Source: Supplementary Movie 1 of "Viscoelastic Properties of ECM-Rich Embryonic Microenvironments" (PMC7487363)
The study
The authors inject ferromagnetic nickel nanorods (each 3 µm long, 300 nm wide) into living quail embryos at HH stage 4. The rods clump into aggregates that become incorporated in the tissue. After overnight culture, the embryo is placed between two crossed pairs of electromagnets, and the aggregates serve as probes of the tissue's mechanical properties.

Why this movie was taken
It is the basic live recording of the method. It is a single-panel, greyscale transmitted-light view of an unlabelled wild-type embryo; the aggregates are detectable in transmitted light. The direction of the external magnetic field is switched during the recording. The movie caption gives the stage as HH7, whereas the text says the measurements were made at HH10. Images were acquired at 15.44 frames/s (40 frames would be about 2.5 s if none were dropped). No clock or scale bar is visible; original images were 0.4 µm per pixel, but this file may be resized.

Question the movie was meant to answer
What, if anything, do the aggregates and the tissue around them do when the magnetic field direction is changed?

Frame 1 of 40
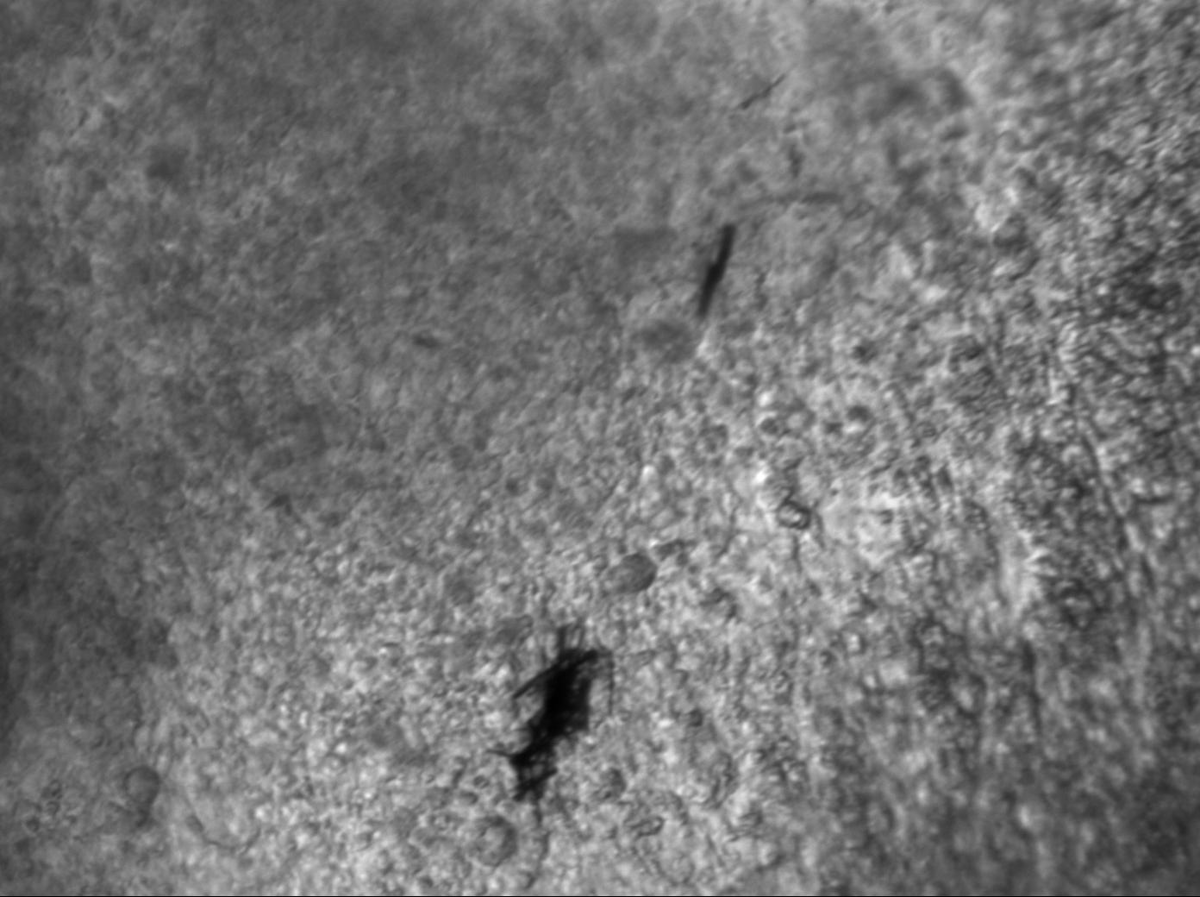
The tissue is a living quail embryo at an early body-forming stage, when sheets and loose groups of cells are folding and moving through a hydrated extracellular matrix. From other work, that matrix contains fibronectin and fibrillin fibres and hyaluronan. Matrix, cell adhesions and contractile cytoskeletons together set how far the tissue yields to a force, how quickly, and whether it springs back.

The nickel rods, injected at HH4, have no biological role; they serve as handles. A field at an angle to an aggregate's magnetic moment twists it. An elastic surrounding should stop the turn and restore the aggregate once the torque is gone, while a viscous one should let it creep and keep some of the rotation. A free aggregate would simply align with the field.

Densely packed, granular-looking cells surround a large, ragged aggregate with protruding spikes, and a slender aggregate lies some distance away. Both are many cells' texture away from being single rods and probably contain many. Their long axes lean in a similar direction, which could reflect a shared field or chance. The streaked, denser tissue along one side may border the embryonic axis, but this is a guess. One frame cannot show whether the tissue is already under load; it gives the reference orientation.

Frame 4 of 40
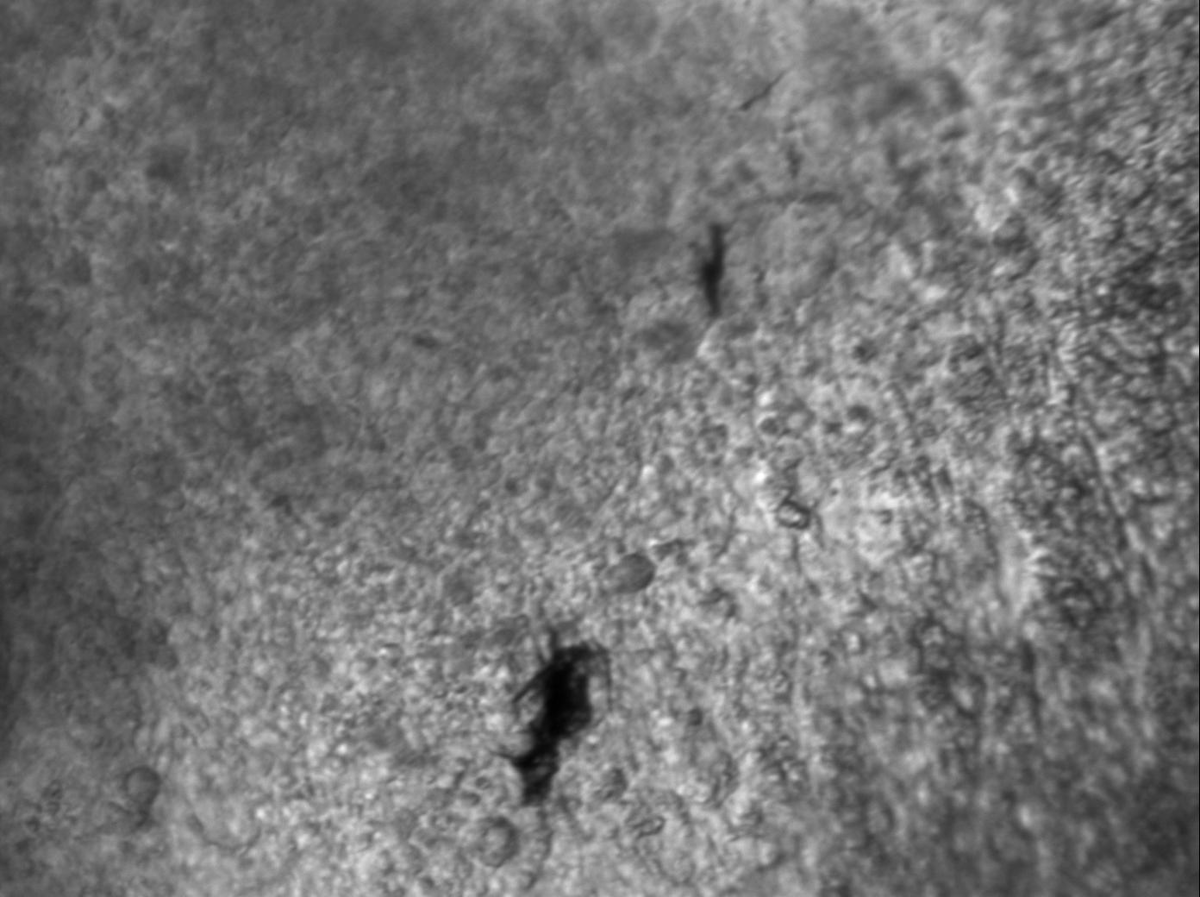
The embryonic tissue yields passively to a sudden twist and is dragged along around each aggregate. Both aggregates hold still until the last frame step, then turn counterclockwise together, the slender one by about 15° and the large one by about 5°. This shared onset suggests that the field had just switched and magnetic torque had begun to load the tissue.

The turn takes about 65 ms if no frames were dropped, too fast for crawling or matrix synthesis, so pre-existing matrix, adhesions and cytoskeleton are probably bending and stretching. The large aggregate's smaller turn could mean firmer anchorage, stiffer surroundings or a different net magnetic moment. A side projection now showing on the slender aggregate suggests that it also rolls or tilts, or that its rods rearrange, so not all of its motion need be tissue strain.

Cells around the large aggregate sweep counterclockwise with it by a few per cent of a cell width, including the rounded cell nearby, while distant tissue barely moves. The whole embryo has therefore not shifted; strain spreads from the aggregates and fades with distance. Whether the turn has stopped, or is recoverable, is not yet clear.

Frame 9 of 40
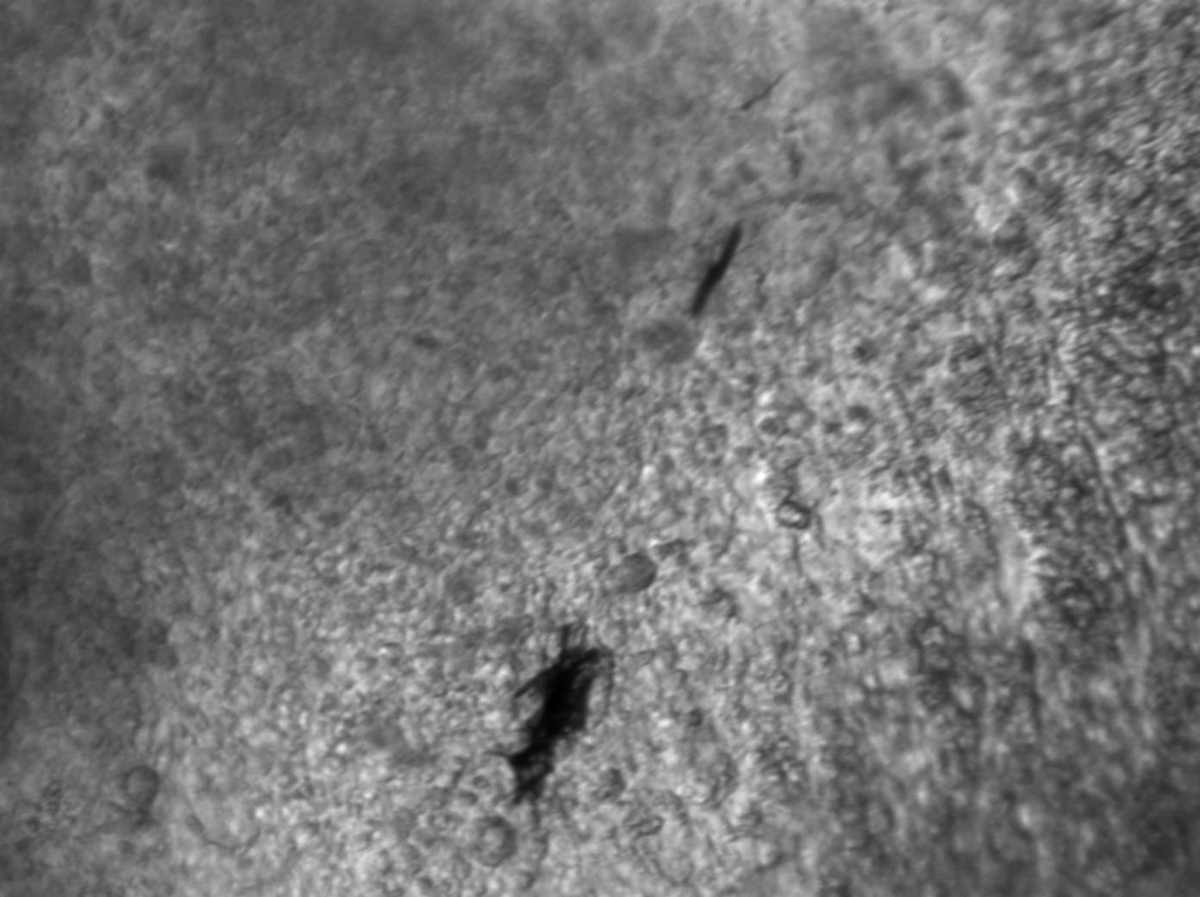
The tissue around both aggregates creeps slightly under load, then is turned quickly the other way. From frame 4 to 7 the slender aggregate turns about 4° further counterclockwise in ever smaller steps and the large one nearly 2°, while adjoining cells follow. Elastic resistance, probably from matrix fibres, adhesions and cytoskeleton, therefore takes up most of the torque at once, and a slower, viscous part follows over about 0.2 s, although a gradually rising field could give a similar tail.

The reversal starts faintly in frame 8 and is nearly complete in frame 9. The slender aggregate swings clockwise by about 28° and the large one by 8°, and the slender one now leans about 8° beyond its starting pose. Elastic recoil toward the starting pose should not overshoot in such a heavily damped setting, so the field was probably redirected and magnetic torque drove at least the last part of the return.

The slender aggregate's side projection disappears too, favouring a reversible roll or tilt over lasting rearrangement of its rods. Nearby cells, including the rounded one, reverse with the large aggregate and also pass slightly beyond where they began, so matrix and cells are strained first one way and then the other.

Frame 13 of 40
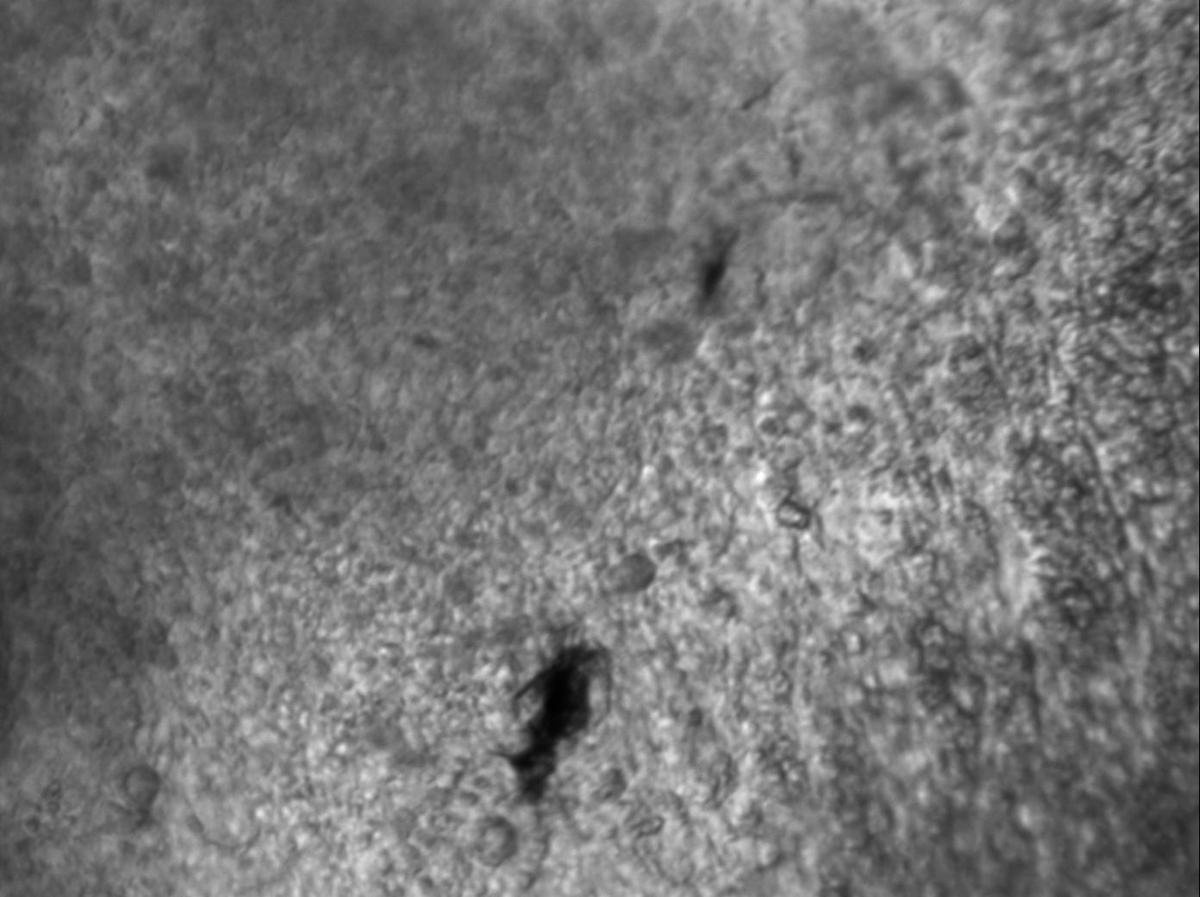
The tissue creeps a little further under the clockwise load, then begins yielding to another twist. From frame 9 through 12 the slender aggregate turns about 5° more, by roughly 3°, then 1.3°, then under 1° per frame, and the large one nearly 2°, while cells beside it keep sliding the same way. A slowing approach like this suits an elastic network of matrix, adhesions and cytoskeleton that reaches balance with the torque against viscous drag. Both aggregates end clearly past their starting lean, so they are probably held there by the field and not resting.

In the last frame both aggregates lose their sharp outlines together. The slender one becomes a short, fanned smear centred on its former position, with its lower end shifted as in a counterclockwise turn, and the large one's spikes soften. The exposure probably caught them mid-rotation, so the angle cannot be read reliably; the whole field softens as well, so a brief focus shift or jolt contributes.

The simultaneous onset again points to a field switch. Cells around the large aggregate, including the rounded one, have already started to swing back counterclockwise with it, so strain reaches them within the same frame.

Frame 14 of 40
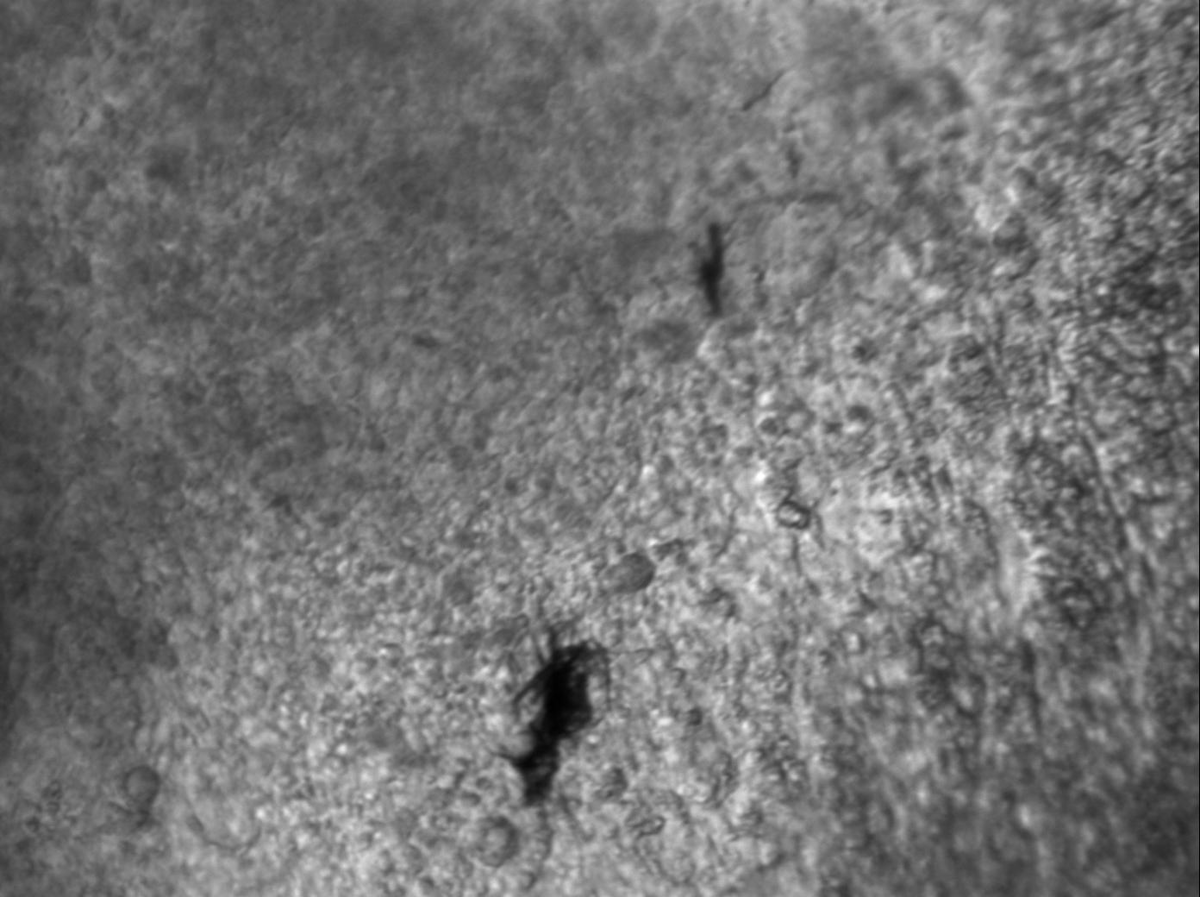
The tissue has yielded to the second twist and let both aggregates come close to a new orientation within about one more frame interval (roughly 65 ms). The slender aggregate is sharp again and stands nearly upright, with its side projection back. The large one has turned several degrees the same way, counterclockwise, and its spikes are crisper. This supports reading the previous blur partly as rotation during the exposure.

The side projection appeared with the first counterclockwise turn, vanished on the return and now reappears, so the slender aggregate probably rolls or tilts repeatably in its pocket of matrix and cells. One full cycle has therefore left no obvious tearing or lasting reshaping, as expected if its attachments deform mostly elastically, though a redirected field could also drive it back to the same pose.

Cells around the large aggregate, the rounded one included, shift counterclockwise again to much the same places as in the first twist. The surrounding tissue therefore repeats its strain along with the aggregates. One frame cannot show whether slow creep follows.

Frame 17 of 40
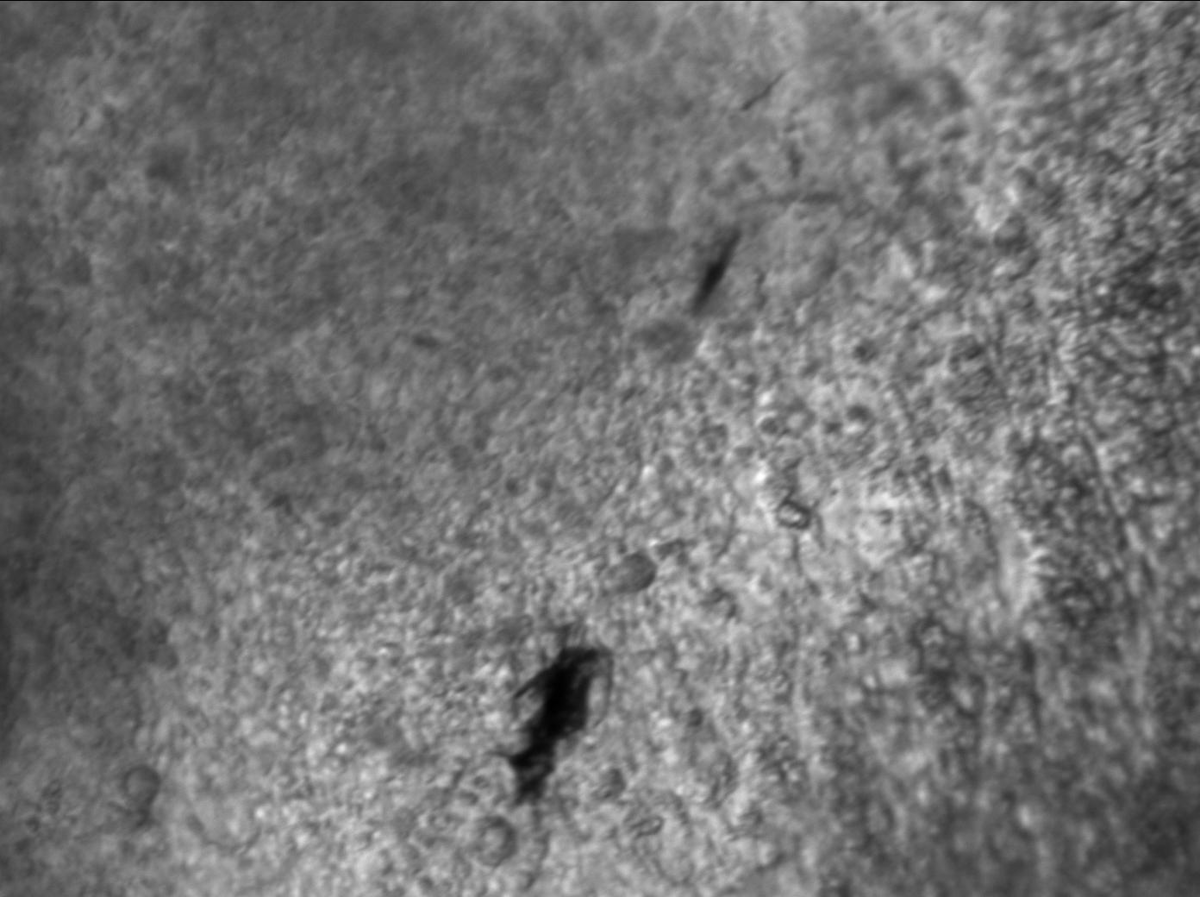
The tissue repeats the same fast, largely reversible deformation, so its mechanical response survives a second cycle. During the second plateau the slender aggregate again creeps a further 2° or so counterclockwise and neighbouring cells follow, slowing by frame 16, as in the first. In the last frame step both swing clockwise: the slender one turns by roughly 27°, regaining its slant and again losing its side projection, while the large one turns about 6° and its upper spikes fade.

Matrix fibres, adhesions and cytoskeleton near the aggregates therefore probably stretch and relax without breaking or rearranging much. Return to nearly the same pose argues against large accumulated viscous flow, but a field redirected to its earlier direction could also restore it.

The turns come about every four frames, roughly 0.3 s, and involve both aggregates together, which fits imposed field switching better than active cell contraction. The rounded cell and others around the large aggregate swing back clockwise with it, so the tissue is strained well outside the aggregate. Fine texture softens across the whole field, so the spikes' fading is probably partly focus.

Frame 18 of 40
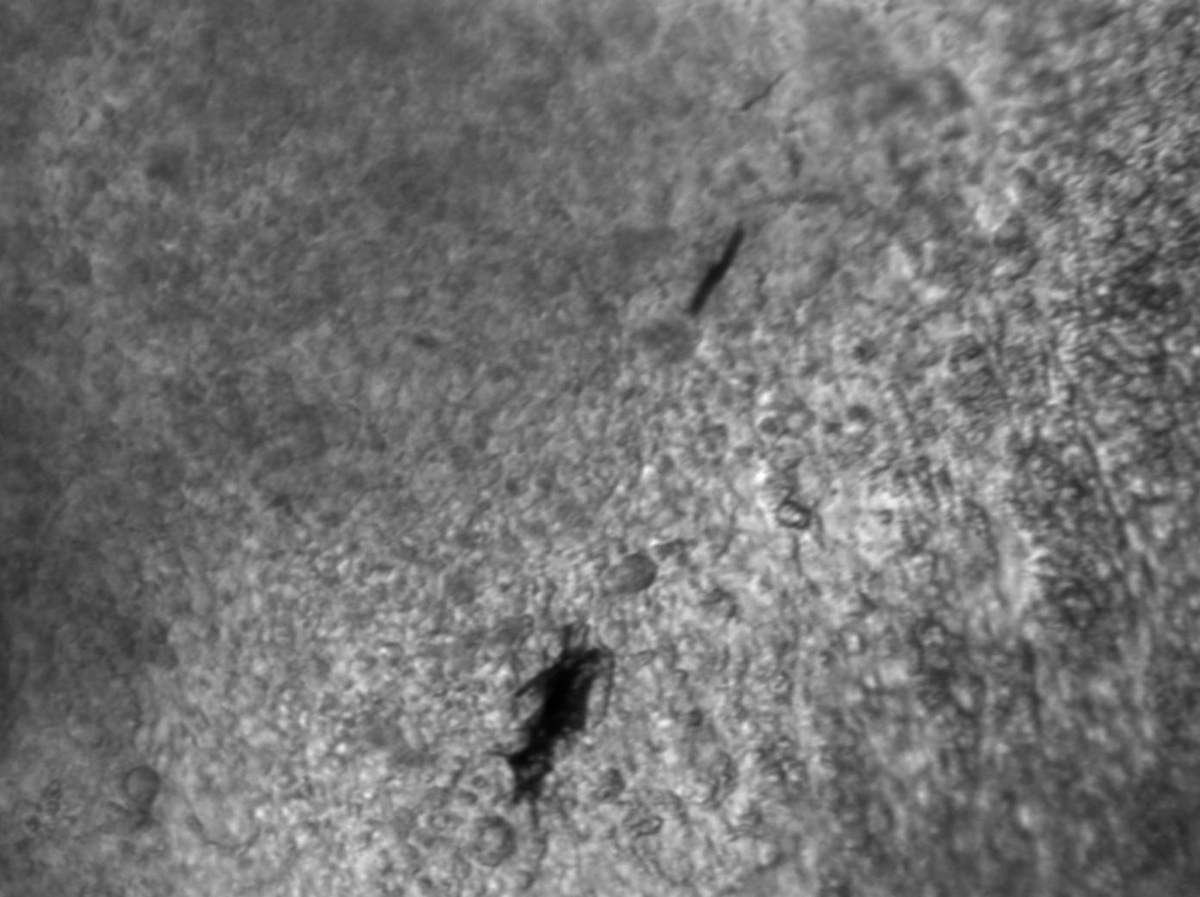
The tissue nearly completes its second return, with both aggregates slowing within about one more frame interval (roughly 65 ms). The slender aggregate, smeared and tapered in frame 17, is now straight, sharp and longer, leaning about 5° further clockwise. The large one turns about 2°, and its upper and lower spikes become crisp again, as does cell texture across the field, so focus explains part of their recovery.

Frame 17 therefore caught the end of the fast turn rather than the resting pose. Cells around the large aggregate also keep moving clockwise in this step, the rounded one included, and end slightly beyond the places they held before any field switch.

The quick slowing suggests that viscous drag, probably from fluid-filled matrix and cytoplasm, delays the motion only briefly before elastic resistance or alignment with the field stops it. Since both aggregates and cells lie on the far side of their starting positions, the tissue is probably loaded in the opposite sense here, not relaxed. Slower creep can be judged only from the coming plateau.

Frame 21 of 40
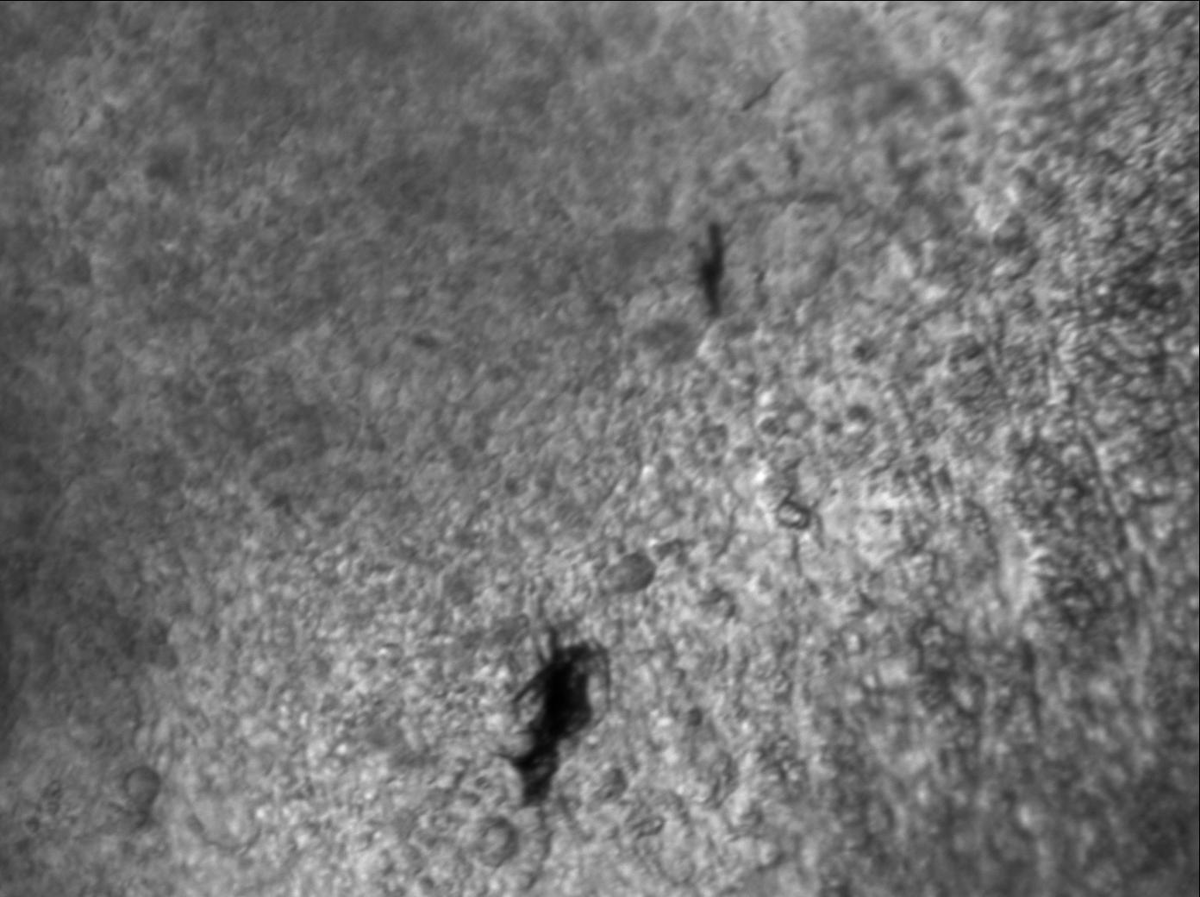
The tissue yields to a third twist in the same way as before, so repeated loading has not visibly weakened or stiffened it. In frame 19 the slender aggregate still creeps about 1° clockwise. In frame 20 it is already turning back by about 3°, as is the large one by about 1°, so the new twist begins during that exposure, when the whole field also softens briefly. In the last frame step the slender aggregate turns counterclockwise by another 27° to stand upright with its side projection back, much as in frame 14. The large one turns about 7°.

The slender aggregate's two ends swing opposite ways by similar amounts while its centre shifts little. The load is therefore mainly torque, as a uniform field should give, and it shears the surrounding matrix and cell contacts around the aggregate instead of pulling it through the tissue. Cells on opposite sides of the large aggregate accordingly move in opposite directions, in a swirl that includes the rounded cell, and they turn together with the aggregate.

